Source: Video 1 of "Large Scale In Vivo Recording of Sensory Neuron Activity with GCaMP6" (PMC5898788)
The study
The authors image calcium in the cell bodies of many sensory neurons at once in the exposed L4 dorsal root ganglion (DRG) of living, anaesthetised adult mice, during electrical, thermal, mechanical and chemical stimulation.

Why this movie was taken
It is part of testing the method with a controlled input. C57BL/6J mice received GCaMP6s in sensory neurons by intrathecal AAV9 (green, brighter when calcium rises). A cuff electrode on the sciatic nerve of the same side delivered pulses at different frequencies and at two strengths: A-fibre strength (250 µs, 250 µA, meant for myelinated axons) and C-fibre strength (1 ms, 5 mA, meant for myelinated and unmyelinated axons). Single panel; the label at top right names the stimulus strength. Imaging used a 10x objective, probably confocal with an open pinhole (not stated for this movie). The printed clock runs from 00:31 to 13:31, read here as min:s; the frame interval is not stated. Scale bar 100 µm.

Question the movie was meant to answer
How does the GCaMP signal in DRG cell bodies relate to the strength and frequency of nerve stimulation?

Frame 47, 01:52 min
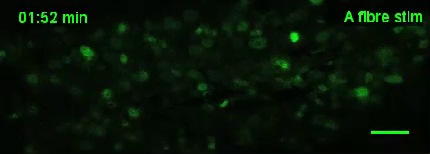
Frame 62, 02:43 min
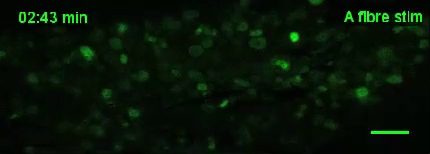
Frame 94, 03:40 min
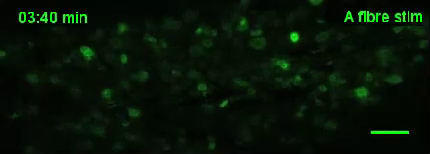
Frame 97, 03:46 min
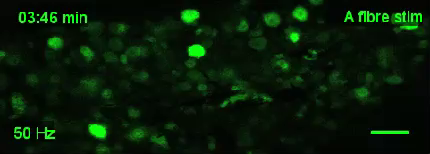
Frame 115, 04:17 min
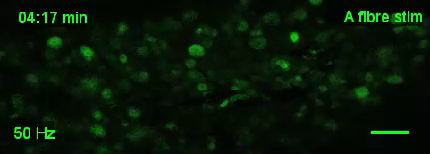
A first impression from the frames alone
One large neuron acts as a frequency filter: strong at 5 and 20 Hz, nearly absent at 50 Hz, strong again later. Seen: it is the brightest large responder at 02:38 but only weak at 03:46-04:05, while other large somata saturate. According to the earlier notes it responds strongly again in the 20 Hz C-fibre-strength train. Recovery argues against damage. Inference: spikes fail at the T-junction, stem axon or soma above a cell-specific frequency. Somatic calcium would then under-report, or even invert, the input rate. Loss of following in the peripheral axon is the alternative.

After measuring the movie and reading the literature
A strong sensory neuron nearly silent at 50 Hz
In one recording from a living mouse, 10 of 12 clearly responding spots glowed brighter when the nerve was stimulated 50 rather than 20 times a second, but 2, including the strongest responder, almost stopped glowing and responded again later, for a reason the movie cannot settle.

What cannot be tested comes first: the movie holds a single 50 Hz train, at the weaker A-fibre strength, in ascending order, in one animal, with no spike recording. The cause of the effect is therefore open.

What is seen is clear for one cell. X, a large soma beside a small flashing neuron, is the strongest large responder at 5 and 20 Hz (41 and 206 grey levels above rest). At 50 Hz it rises 9-14, apart from a short bump of 40, and responds again later (175 at C-strength 20 Hz). Five other large somata increase by 31-136% in that train. Among 12 responders rising more than 60 at 20 Hz, 10 increase at 50 Hz and 2 fall below a fifth: X and x163/y55. With a lower cut-off it is 3 of 22, plus one at 0.203, but these extra ones are dim.

The field did not move and neighbours kept brightness and sharpness. One control went partly against a special role for 50 Hz: 7 of 25 spots also fell between 5 and 20 Hz, for causes I did not separate.

I infer that most spikes fail to reach these two somata. X at 50 Hz is about as bright as in its 1 Hz train, and it returns in steps. The first reader placed the failure at the T-junction, stem axon or soma. Nothing shown distinguishes that from failure in the peripheral axon or at the cuff. For the ganglion: X's steps are not shared with other cells. For the periphery: one high-threshold cell, x98/y115, nearly silent at A-strength 20 Hz, joined in at 50 Hz, hinting that the effective stimulus changed, or that movement added input. Fatigue after the 20 Hz train is also possible.

The source paper does not report this. Figures 2 and 3, the ones showing electrical stimulation, stop at 5 and 20 Hz, and the text says fluorescence rises with frequency and is a useful proxy for firing. The nearest known paper opened, PMC11284050, shows reversible block of mouse A-delta trunk axons at 50 Hz and above, ex vivo and gradual. The nearest imaging study, PMC6709205, used supramaximal half-second trains and saw peaks rise to 150 Hz in four parvalbumin cells, which argues against a general limit at 50 Hz.

What is left as new is small: a visible exception, in 2 of 12 clear responders, to the rule that brighter means faster. Repeating random frequencies at supramaximal strength with dorsal root recording would decide.

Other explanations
1. Filtering inside the ganglion (the first reader's inference), about 35%. For: X's steps are not shared with other cells (frame-to-frame correlation -0.51 to 0.38), and X was the best 5 Hz responder. Against: nothing places the failure in the ganglion.
2. Peripheral axon following or a cuff/threshold shift, about 40%. For: 250 uA is the weaker pulse; x98/y115 is almost silent at A-strength 5 and 20 Hz (0.8, 6) yet rises 42-80 at 50 Hz and is strongly driven at C-strength (43-187), so a high-threshold cell joined in. PMC11284050 shows trunk block of A-delta axons at 50 Hz and above. Against: lack of step synchrony; big cells keep steady plateaus; the published A-delta example blocked progressively, X failed at once. The second "recruited" cell, x314/y52, flickers irregularly, so it is weak evidence. Contraction-driven firing could also recruit cells; distal nerve cutting is not stated for this movie.
3. Calcium entry or indicator failing with spikes intact, about 10%. Against: loss from the first frame, mid-train rebounds.
4. Order effect or fatigue after the 20 Hz train about 1 min earlier, about 10%. Cannot be excluded.
5. Focus loss of X alone, about 5%. Against; the low shape correlation at frames 97-100 leaves a little room.

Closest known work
Nearest: PMC11284050 (opened, passages read). Mouse peripheral nerve single fibres; suprathreshold 50-1000 Hz reversibly blocks A-delta axons, 10-50 Hz blocks C axons, none at 5 Hz. Same: reversible frequency-dependent failure near 50 Hz. Differs: ex vivo, no somata imaged, A-delta block gradual, block placed in the trunk.
PMC6709205 (opened): GCaMP6s in PV+ DRG neurons, 1-300 Hz in random order, 0.5 s supramaximal trains; peaks rise to 150 Hz and then plateau (4 cells); root potentials constant to 75 Hz. Closest imaging test, and it found no loss at 50 Hz.
PMC9847955 (opened): spike filtering between spinal nerve and dorsal root in vivo, stronger in C-type units.
PMC4247381 (opened): model of T-junction filtering in unmyelinated neurons.
PMC4686302, PMC9643723: abstracts only.
Left as new: an in vivo image of 2 of 12 DRG responders falling at 50 Hz beside rising neighbours.

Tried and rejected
Drift or focus as the main cause. "One cell only" (at least one more clear case). Clipping (it understates the loss). My earlier statement that X and two other cells changed together near frame 102: withdrawn, since a check shows a ramp in x98/y115, a largest step at frame 103 in x86/y52, and step correlations with X of 0.32 and 0.38. My earlier use of x314/y52 as a clean recruited cell: weakened, it flickers. A local registration box near X gave spurious 9 and 27 px shifts in the 20 Hz train because X dominated the box; whole-field registration used instead. Searches for in vivo GCaMP reports of A-cell dropout at high rate found none in the open set, which is a limited search.

